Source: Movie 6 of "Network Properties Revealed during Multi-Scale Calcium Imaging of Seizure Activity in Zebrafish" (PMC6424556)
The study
The authors use fast spinning-disk confocal calcium imaging, at whole-brain and single-neuron scales, to examine network activity in awake larval zebrafish (5–6 days postfertilization) under control conditions or exposed to one of two drugs, PTZ or 4-AP. Larvae are paralyzed with pancuronium and embedded in agarose.

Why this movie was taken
It is the PTZ example of the single-neuron-level recordings in the optic tectum, made with a 20× objective; companion movies show control and 4-AP fish. PTZ (10 mM in the bath) blocks GABA-A receptors and is used as an acute seizure model; imaging began at least 40 min after it was added. The fish is Tg(neurod1:GCaMP6f) in the nacre background: neurons express the calcium sensor GCaMP6f (grey, brighter when calcium rises), in a mosaic pattern in the tectum. The cerebellum, where baseline expression is prominent, was also measured in these recordings. Single panel, no labels, clock or scale bar. Acquired at 20–30 frames per second; played at 5× speed. The real time between movie frames is not stated.

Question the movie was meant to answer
How does calcium change over time in individual tectal neurons and in the surrounding field during PTZ exposure, and how does activity in different cells and areas relate in time?

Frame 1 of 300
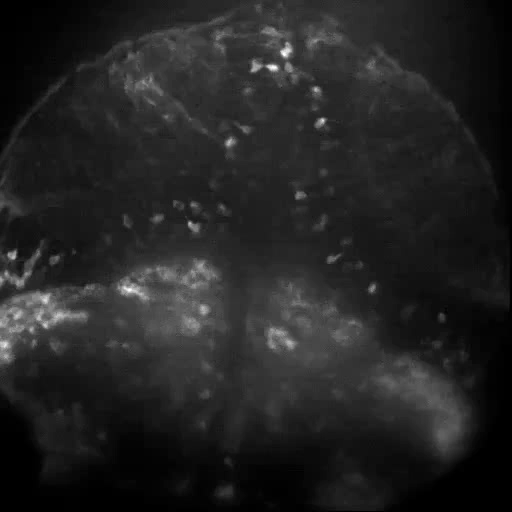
The optic tectum, the larva's main visual centre, fills the rostral half of this view as two lobes flanking the midline, with the cerebellum behind it and the hindbrain beyond. In larval tectum generally, most cell bodies lie in a periventricular layer near the midline and send processes into lateral neuropil, where retinal axons and local interneurons meet. Excitation there is normally held in check by GABA released from inhibitory neurons, which keeps activity sparse and local. PTZ has been blocking GABA-A receptors for at least 40 minutes, so recurrent excitation should now be able to recruit many neurons together. The recording asks whether cells fire singly or as a population, and whether tectum and cerebellum rise together.

At this moment the network looks as if it is between large discharges: most tectal neuropil is dim and scattered somata stand out. The exception is a patch of rostral neuropil in one lobe, with a thin oblique process running from it toward a medial soma; it may be an active assembly. The bright somata may be firing, or may simply express more GCaMP6f in this mosaic line; one frame cannot separate the two. The cerebellum is brighter, consistent with its prominent baseline expression rather than necessarily with activity. Its sharper cells on one side and hazier signal on the other probably reflect a tilted brain, not lateralised activity.

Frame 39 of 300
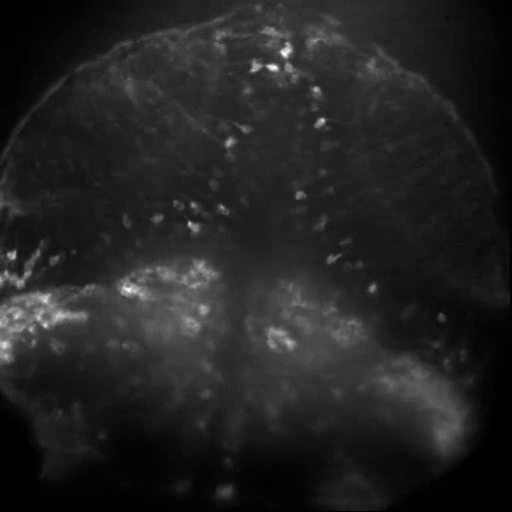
The tectum is working in small assemblies, each a patch of neuropil that can rise with a few cell bodies. In the lobe on the side with the sharper cerebellar cells, the rostral neuropil patch that was bright at the start loses signal until about frame 33, as expected when calcium is cleared after a burst. Its oblique process dims too, but the medial soma loses only about a tenth of its brightness, so resting GCaMP6f expression probably makes up much of that cell's signal.

From frames 15 to 19 a second assembly fires in the same lobe: one neuron of the caudal cluster nearly doubles in brightness, several neighbours rise less, and a hazy patch of neuropil rostral and lateral to them lifts. A small far lateral patch in the opposite lobe rises over the same frames, so the two lobes may share an input or simply coincide.

At frames 34 to 37 the rostral neuropil lights again, in and beside the first patch. Over the same frames a bright cell at the lateral end of the medial cerebellar group rises by about a quarter, after fading in parallel with the first patch. Even these local events can therefore include the cerebellum, although most of it stays steady. Despite the GABA-A block activity stays confined, perhaps by remaining inhibition.

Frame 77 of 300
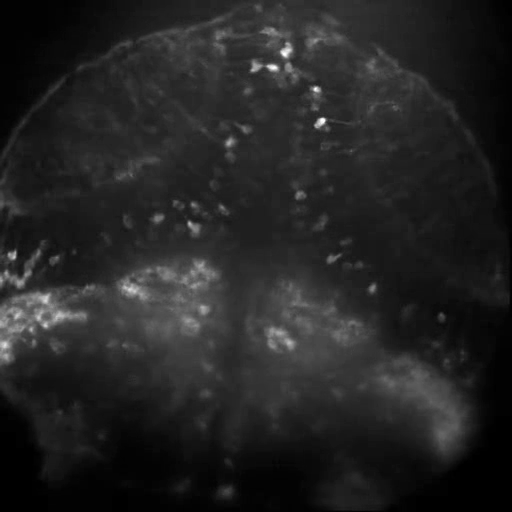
The tectum now recruits a group of neighbouring neurons together, in the rostral part of the lobe opposite the earlier patch. One periventricular neuron brightens by about two thirds, along with its lateral neurite and an arbor-bearing patch of neuropil. A more rostral soma rises almost as much, and a chain of dimmer cells caudal to them lifts too, one with its own process. The rise begins at frames 57 to 58 and is strongest near 60 to 62. By 77 the neuropil has lost about two thirds of its gain, while the main soma and its neurite stay brighter than before. Thin processes probably clear calcium faster than a soma, with its smaller surface-to-volume ratio.

The shared timing suggests common input or local recurrent excitation, which GABA-A block should favour, though larval tectum also forms such compact assemblies spontaneously without PTZ (PMC6021757). A small spot at the edge of the medial cerebellum on the same side brightens at 58 to 60, so the event is not strictly tectal.

As it decays, a streak and broad haze of neuropil light in the other lobe from frame 74, farther caudal and lateral than its earlier patch. A neuron of the caudal cluster brightens by about a fifth in the same frames, with weaker rises in its neighbours. Whether the two lobes' events are linked is unclear. Most of the cerebellum stays steady, so activity is still local.

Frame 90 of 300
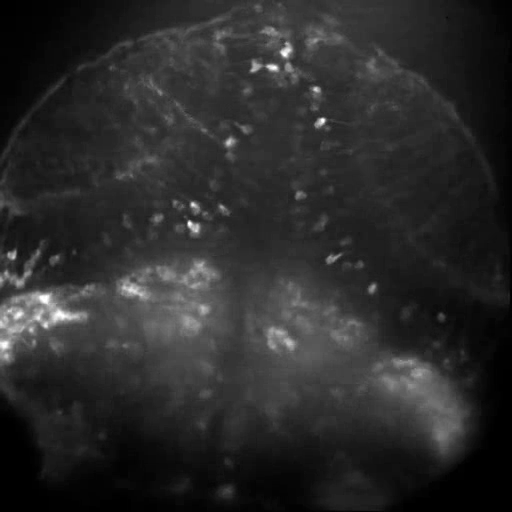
The network now moves from isolated events to a rise shared widely by tectum and cerebellum. Between frames 82 and 84 the oblique process in the lobe of the first patch lights along its length, with speckled rostral neuropil around it. Its medial soma brightens by about a quarter, so that cell's signal is not only expression. In the same frames two caudolateral somata in the opposite lobe brighten by a fifth or more, and that lobe's lateral neuropil is already raised, so the tectum is recruited on both sides. From 84 to 88 several caudal periventricular neurons of the first patch's lobe follow, some by about half or more, with a strip of neuropil rostral to them.

The lateral cerebellum steps up at frame 86 on both sides together, then climbs through 90, and the haze between the two sides lifts, probably including out-of-focus neurons.

The tectum therefore leads by a few frames. That order suggests recruitment across connected regions, or a common input with different delays; it does not show that tectum drives cerebellum. Weakened GABA-A inhibition would favour such spread. Participation is still selective: one neuron on the lateral side of the caudal cluster holds the level it reached earlier, and the previously active neuron in the other lobe continues to decay. This could be the start of a larger discharge.

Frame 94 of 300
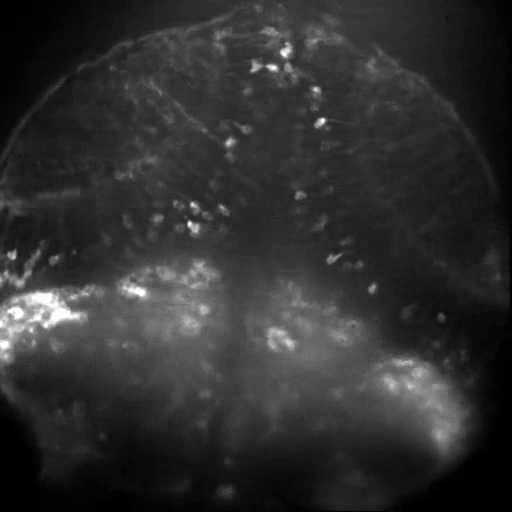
The discharge now builds mainly in the cerebellum, while the tectum adds little. The lateral cerebellum on the side of the first tectal patch climbs steeply between frames 90 and 92, together with a compact group of cells nearer the midline, then rises only slightly through 94. The opposite lateral cerebellum brightens over the same frames, with separate bright spots emerging from its haze, so the recruitment is bilateral and close to simultaneous. The broad glow over the hindbrain also lifts, probably from active cells out of focus.

Many of these cells are probably granule neurons, which express neurod1. They share mossy-fibre input and are normally restrained by GABA from Golgi cells, so PTZ could let a common excitatory volley drive them together.

In the tectum, the caudal neurons hold or dim slightly and most neuropil stays near its earlier level. Faint rises do appear at the caudolateral edge of both lobes: a far lateral spot in the opposite lobe, and a strip of deep neuropil in the first patch's lobe that gains about a quarter by 94. The two regions overlap in time but differ in strength and course, so this is not yet one uniform brain-wide discharge.

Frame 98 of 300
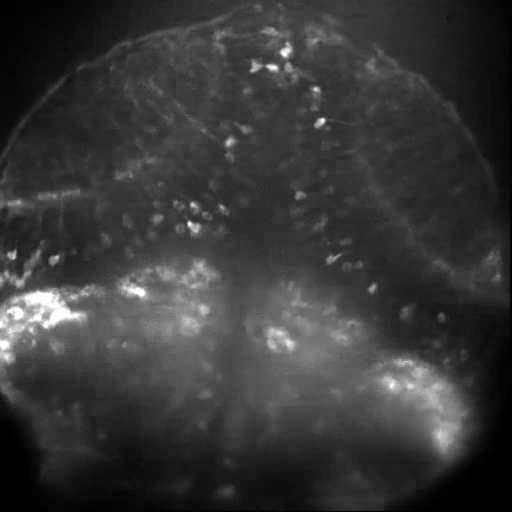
The discharge now reaches back into the tectum, this time along a narrow band of neuropil in each lobe rather than through one patch or one neuron's arbor. In the lobe of the first patch, the band at the caudolateral neuropil brightens by about two thirds between frames 94 and 98, and thin processes running from it toward the cell layer become visible. In the other lobe, a curved band along the border between neuropil and cell bodies strengthens through 97 to 98, continuous with the faint caudolateral rise I noted earlier. This layout suggests a shared deep lamina. In larval fish the deepest tectal laminae receive some retinal axons as well as non-retinal inputs (PMC5777135), and tectal output axons run there; which of these carries the signal is unclear.

One caudolateral soma beside the cerebellum brightens by nearly half and others rise less, while the rostral midline cells and the first patch's oblique process roughly hold. The cerebellum on the opposite side and the hindbrain haze keep rising; the sharper cerebellar side is near display saturation, so further increases there could be hidden. The discharge is becoming bilateral but still layer-selective.

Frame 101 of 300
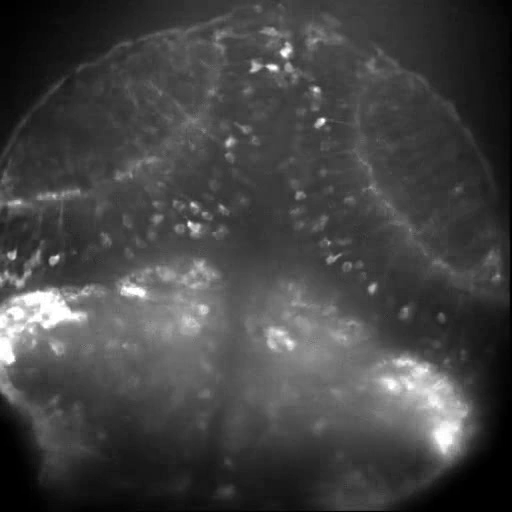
The discharge now spreads rostrally through the deep tectal neuropil and begins to draw in the neurons bordering it. In the lobe opposite the first patch, the band that was active caudolaterally extends forward by frame 99 and strengthens through 101 into an arc around the neuropil. The other lobe adds a fainter rostral stretch by 100 to 101, where the earlier oblique process meets the deep border. More periventricular somata emerge in both lobes, with fine processes bridging cell layer and band.

Periventricular neurons typically send one main process into the neuropil, so these links suggest that tectal neurons themselves contribute to the band, alongside possible incoming axons. The caudal-to-rostral order could reflect recurrent excitation spreading with GABA-A inhibition blocked, or graded timing of a shared input. Superficial neuropil stays much dimmer, which argues against a general retinal volley.

The cerebellum opposite the first patch keeps climbing, most strongly at its caudolateral tip, while the rostral midline tectal cells barely change.

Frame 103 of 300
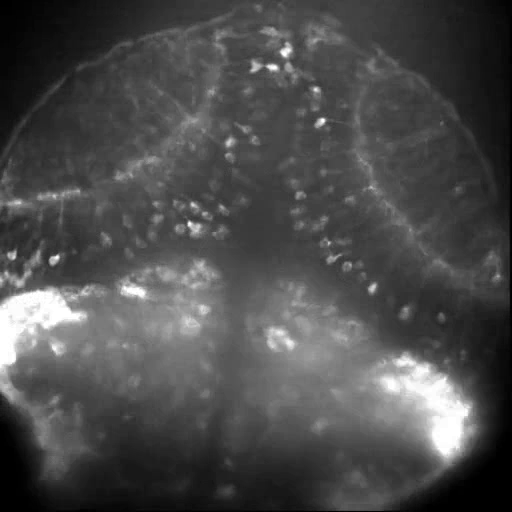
The cerebellum and the deep tectal neuropil now climb together. On the cerebellar side opposite the first patch, the caudolateral tip rises first and the increase fills rostrally and medially through frames 102 to 103, until separate bright cells merge. The other lateral cerebellum fills in too, so both sides are still climbing, though clipped brightness now hides their peaks. So steep and dense a rise suggests many neurons, probably granule cells, firing repeatedly so that calcium accumulates, with GABA-A block weakening Golgi-cell restraint. The hindbrain haze also lifts, some of it probably light scattered from the cerebellum.

In the tectum, the deep band beside the first patch gains about a fifth rostrally along the cell-layer border, making the two lobes more alike, while the caudolateral parts of both bands are close to levelling off. In the opposite lobe, a thin process crossing toward superficial neuropil emerges by 103, the first sign here of activity leaving the deep lamina; it may be one neuron's neurite or an incoming axon. Many periventricular somata also brighten, some by more than a tenth in two frames, so the cell layer is being recruited along with its neuropil.

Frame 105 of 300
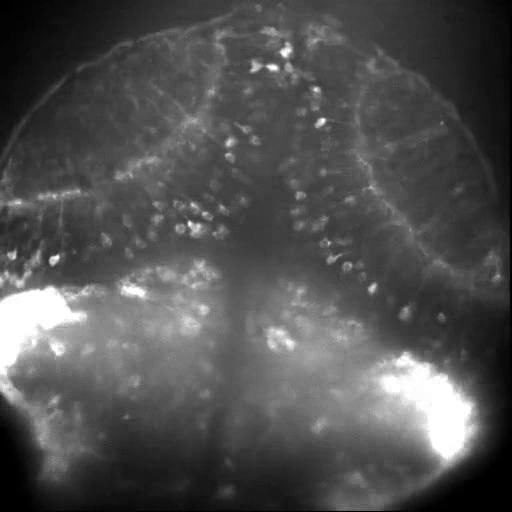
The tectal discharge reaches its plateau while the cerebellum continues to escalate. Opposite the first patch, active cerebellar cells now fill the stretch between the caudolateral tip and the rostromedial margin, turning a speckled group into one nearly continuous active mass by frame 105. The other lateral cerebellum also loses its remaining dim gaps. The surrounding hindbrain signal lifts again, but much of that may be scattered cerebellar light, and clipping means the merging cannot prove that every cell is firing. The increase is still under way, so calcium entry continues to outpace clearance, probably through sustained firing with weakened Golgi-cell inhibition.

In the tectum, the deep bands stand at roughly three to four times their level before the discharge and barely rise over these two frames, while fine processes crossing toward the superficial neuropil stay clear. Many periventricular somata in both lobes now stand out, about twice as bright as before the discharge. Part of that gain is haze spreading over the whole tectum, but many cells also gain against their own surroundings, so the cell layer takes part in the discharge.

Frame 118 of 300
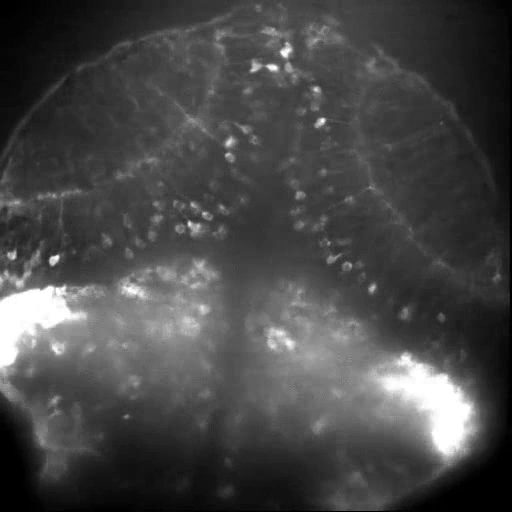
The discharge now crests and begins to wane, the tectum turning first. Its deep bands are highest by about frames 104 to 107 and are already declining at 109, when the cerebellum is just reaching its greatest extent. The cerebellum opposite the first patch keeps spreading until about frames 109 to 110, then its most active area shrinks back, losing its rostromedial margin and thinning along its inner edge by 118. Calcium clearance there must now exceed entry, so firing has probably slackened, perhaps through adaptation, transmitter depletion or inhibition that PTZ spares, such as GABA-B. The decline is slower than the rise, as expected from indicator kinetics and lingering calcium. The sharper side recedes over the same frames, though clipping hides most of its course.

By 118 the deep bands have lost a quarter or more of their signal, and most periventricular somata dim more gently. The regions therefore share an episode but not one time course. One exception is the oblique process in the first patch's lobe: it and its medial soma rise further to about frame 107 and still stand out at 118 against the fading band, probably because that neuron fired again. A caudolateral soma beside the cerebellum likewise keeps gaining until about 111.

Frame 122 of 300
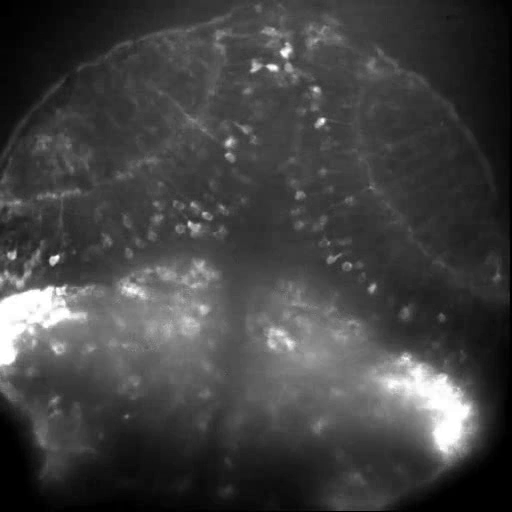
A new local event starts in the tectum while the larger discharge is still winding down. In the lobe of the first patch, the lateral neuropil, superficial to the deep band, is quiet through frame 120. A faint patch then appears at 121 and strengthens by 122 into a mottled cluster with streaks reaching toward the band. The band itself does not rise with it. No soma clearly does either, apart from a slight lift in one dim cell lateral to the caudal cluster, so most of the active processes probably belong to neurons outside this plane or to incoming axons, possibly retinal. The other lobe shows no matching patch, which points to a local ensemble rather than another bilateral volley.

The cerebellum continues to clear calcium on both sides. Opposite the first patch, its active area thins further, and on the sharper side separate cells re-emerge from the clipped area, confirming a decline that saturation had hidden. The oblique tectal process also fades. The tectum can therefore ignite locally while cerebellar activity falls, so the two regions are only loosely coupled here.

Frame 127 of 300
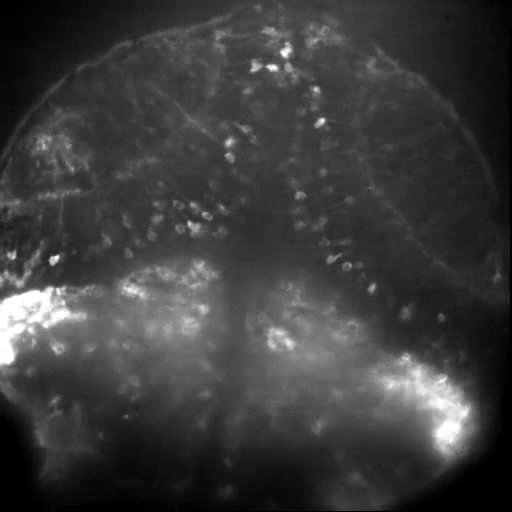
The local tectal event and the cerebellar discharge now move in opposite directions. In the lobe of the first patch, the lateral neuropil cluster keeps gaining calcium, mostly by about frame 124 or 125. It is still bright at 127, with a faint haze reaching rostrally and streaks extending toward the deep band. It stays confined to one territory, and the opposite lobe's deep arc goes on fading, so surrounding neuropil is not being recruited. With GABA-A blocked, that containment may reflect the limited reach of the active arbors or neighbours still refractory after the discharge. One dim soma lateral to the caudal cluster holds a small gain while other somata fade, so it may belong to the ensemble, but most of the signal's source remains open.

The cerebellum opposite the first patch clears calcium steadily. Its rostromedial stretch breaks into separate spots first, while the caudolateral tip, which had climbed most steeply, stays brightest. The tip probably reached the highest calcium or fired longest, although denser expression there could contribute. The sharper side also loses some of its clipped area.

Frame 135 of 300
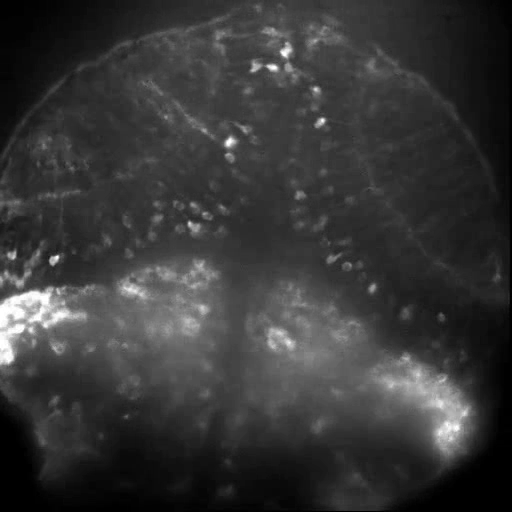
A single tectal neuron, or a very small group, now fires again while the larger discharge keeps subsiding. In the lobe of the first patch, the oblique process brightens abruptly by about frame 131, and its medial soma rises with it. Their shared timing strengthens the link between the two. A second strand and speckles beside the process's outer, rostral end also light, probably its own branches or a neighbour's neurite. This is its third clear rise since frame 83, and this time neither the deep band nor the cerebellum rises with it. It therefore can fire without a regional volley, perhaps because its own input or excitability is high.

The lateral neuropil cluster loses most of its signal by 135 without having spread, confirming a brief, contained event. The cerebellum opposite the first patch also keeps clearing calcium: even the caudolateral tip now resolves into separate bright spots, though it remains the brightest part.

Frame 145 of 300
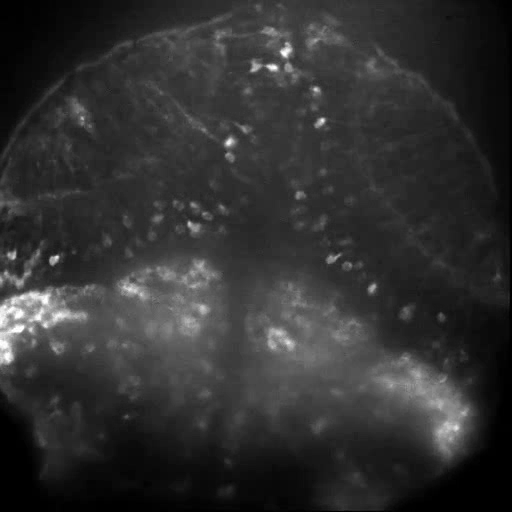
The tectum starts small local events in both lobes while calcium from the larger discharge continues to clear. In the lobe of the first patch, a compact, speckled patch of superficial neuropil lights from frame 141 and is near its strongest by 144 to 145. It lies just rostral to the lateral cluster, which has now almost faded. The delay and the gap between the two sites favour a separate ensemble over a wave spreading from the cluster, although a weak synaptic link is possible. No visible soma in that lobe rises with it, so the signal probably comes from incoming axons, possibly retinal, or from arbors of cells outside this plane.

Over the same frames, 141 to 143, two caudolateral somata in the opposite lobe brighten by about a tenth, and faint neuropil lateral to them lifts. The coincidence could mean a shared input to both lobes, or chance.

The oblique process loses signal while its medial soma stays bright, again consistent with faster clearance in thin neurites. The cerebellum dims gradually on both sides, and the deep band opposite fades further. Tectal microcircuits therefore keep igniting without re-engaging the regional discharge, despite the continuing GABA-A block.

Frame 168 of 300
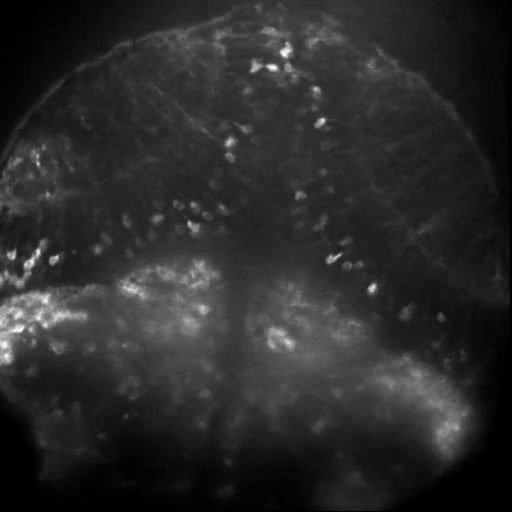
The tectum ignites a run of local ensembles, and nearby cell bodies take part in at least two of them. At the rostral margin of the first patch's lobe, a small neuropil patch brightens from about frame 152, peaks near 157 and decays. From 155 to 161, two caudolateral somata in the opposite lobe brighten by about half, with a short oblique neurite and neuropil beside the deep band, so these cells probably supply the active arbor.

The largest event follows. In the lobe of the first patch, the far lateral neuropil is quiet through frame 160, then lights from 161 to 164 as a mesh of bright spots and branches over a diffuse haze, reaching the outer deep band. A chain of caudolateral somata next to the cerebellum rises with it and goes on strengthening to 168, when the neuropil has already begun to fade; one dim soma nearer the caudal cluster doubles. That lag fits slower calcium build-up in somata, so these cells may supply some of the active arbors, though shared input could drive both.

The superficial patch from the last note has cleared. The cerebellum is slowly settling with no new surge, but one or two cells in its medial group on the sharper side begin to brighten from about 165, just after the mesh, so a few cerebellar cells may follow this tectal event.

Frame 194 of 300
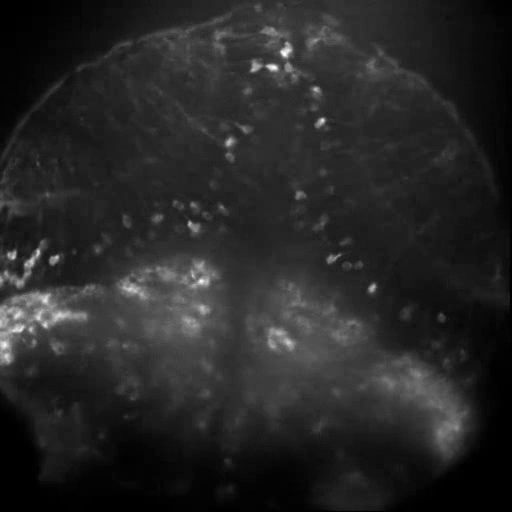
The tectum clears calcium from its latest ensemble, then fires again in both lobes. In the lobe of the first patch, the far lateral mesh loses most of its signal by about frame 177. A few cells of the medial cerebellar group on the sharper side, already rising, brighten strongly by 172 and hold that level as the mesh fades, so they probably keep firing or clear calcium slowly.

In the opposite lobe the short oblique neurite fades, and a small patch of superficial lateral neuropil appears at 183 to 186, then weakens by 194. It has no visible active soma, so incoming axons or out-of-plane cells probably drive it.

The ensemble beside the cerebellum in the first patch's lobe then repeats at lower strength: from 186 to 190 its caudolateral somata and the outer deep band rise by about a fifth, with a faint lift of the neuropil. The somata are still distinct at 194 because they fired again, as well as through slow clearance and resting GCaMP6f expression. The same medial cerebellar cells take a second step up over these frames. Their two rises beside two tectal events suggest a shared input or a tectal–cerebellar link, though two pairings cannot establish it. The rest of the cerebellum keeps slowly settling.

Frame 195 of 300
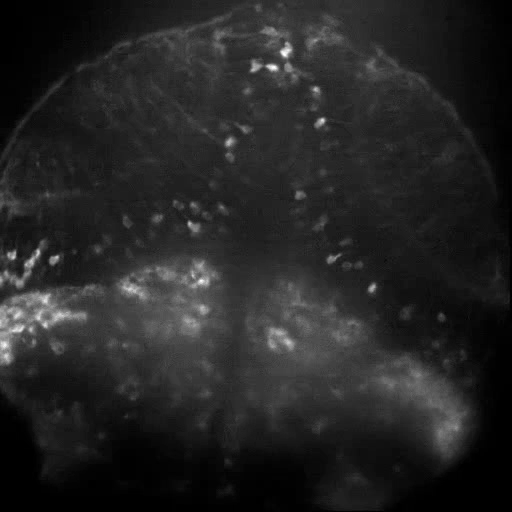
The quiet stretch may be ending, because a faint mottled patch of rostrolateral neuropil appears in the lobe of the first patch over this single frame step. It gains about a fifth while the surrounding tectum holds or dims slightly. One step this small, with the video's texture also refreshing here, cannot by itself prove firing. If it is real, it is a local event that begins in neuropil, with no visible soma rising at the same moment.

Elsewhere the system holds. The caudal cluster, the caudolateral somata, and the medial soma with its oblique process keep their levels, and only a faint streak remains at the outer deep band. The cerebellum is unchanged on both sides. PTZ is therefore not keeping these neurons in continuous synchronous discharge: even with GABA-A receptors blocked, the network has pauses, perhaps maintained by refractoriness or by the inhibition that remains.

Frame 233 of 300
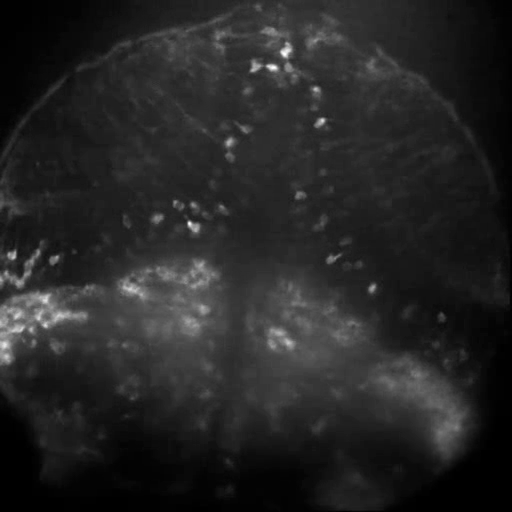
The network mostly recovers in this interval, but small tectal ensembles interrupt the lull. In the lobe of the first patch, the rostrolateral neuropil patch strengthens to a peak at about frames 197 to 198, some 60% above its earlier level, and fades by about 215. A neuron on the medial side of the caudal cluster brightens by about a quarter between 199 and 205, as that patch decays, so it may belong to a separate event or follow with a delay.

The streak at the outer deep band nearly disappears, and the caudolateral somata lose signal gradually but remain visible. The medial cerebellar cells that had brightened on the sharper side also lose most of their gain, while the rest of the cerebellum dims only slightly.

From frames 227 to 229 two neurons of the caudal cluster brighten by about a quarter to a third, a neighbour rises less, and a faint haze lifts in the neuropil rostral to them. A thin patch in the opposite lobe's lateral neuropil rises over the same frames, which could reflect shared input. These cells then hold their level to 233. No regional discharge follows: depleted transmitter, adaptation or spared inhibition probably delays the next one.

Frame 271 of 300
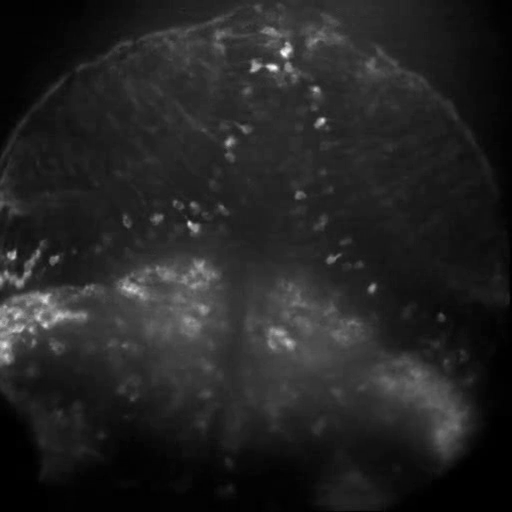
The tectum's small ensemble fires a second, stronger time before the network settles. In the lobe of the first patch, the same two caudal neurons step up again at frames 236 to 237, each by nearly a fifth or more, and a dimmer lateral neighbour rises slightly with them. A thin process and a faint patch of neuropil rostrolateral to them light over the same frames, so the cells probably drive their own arbors. The repeat after a held plateau suggests a second burst on top of calcium that had not cleared. It ends locally: the somata start to fall by about 244 to 248, and the neuropil fades by about 250.

The lateral neighbour then brightens by about a quarter at 255 to 258, while the first two cells go on fading. A dim soma lateral to it rises with it, and a faint, broad haze lifts in the lateral neuropil. Activity thus passes to a more lateral set of cells, either through weak coupling or through separate drive. The lateral neighbour's soma is still raised at 271.

The opposite lobe and most of the cerebellum show no new activity. Even with GABA-A receptors blocked, one active group need not recruit the rest of the cluster.

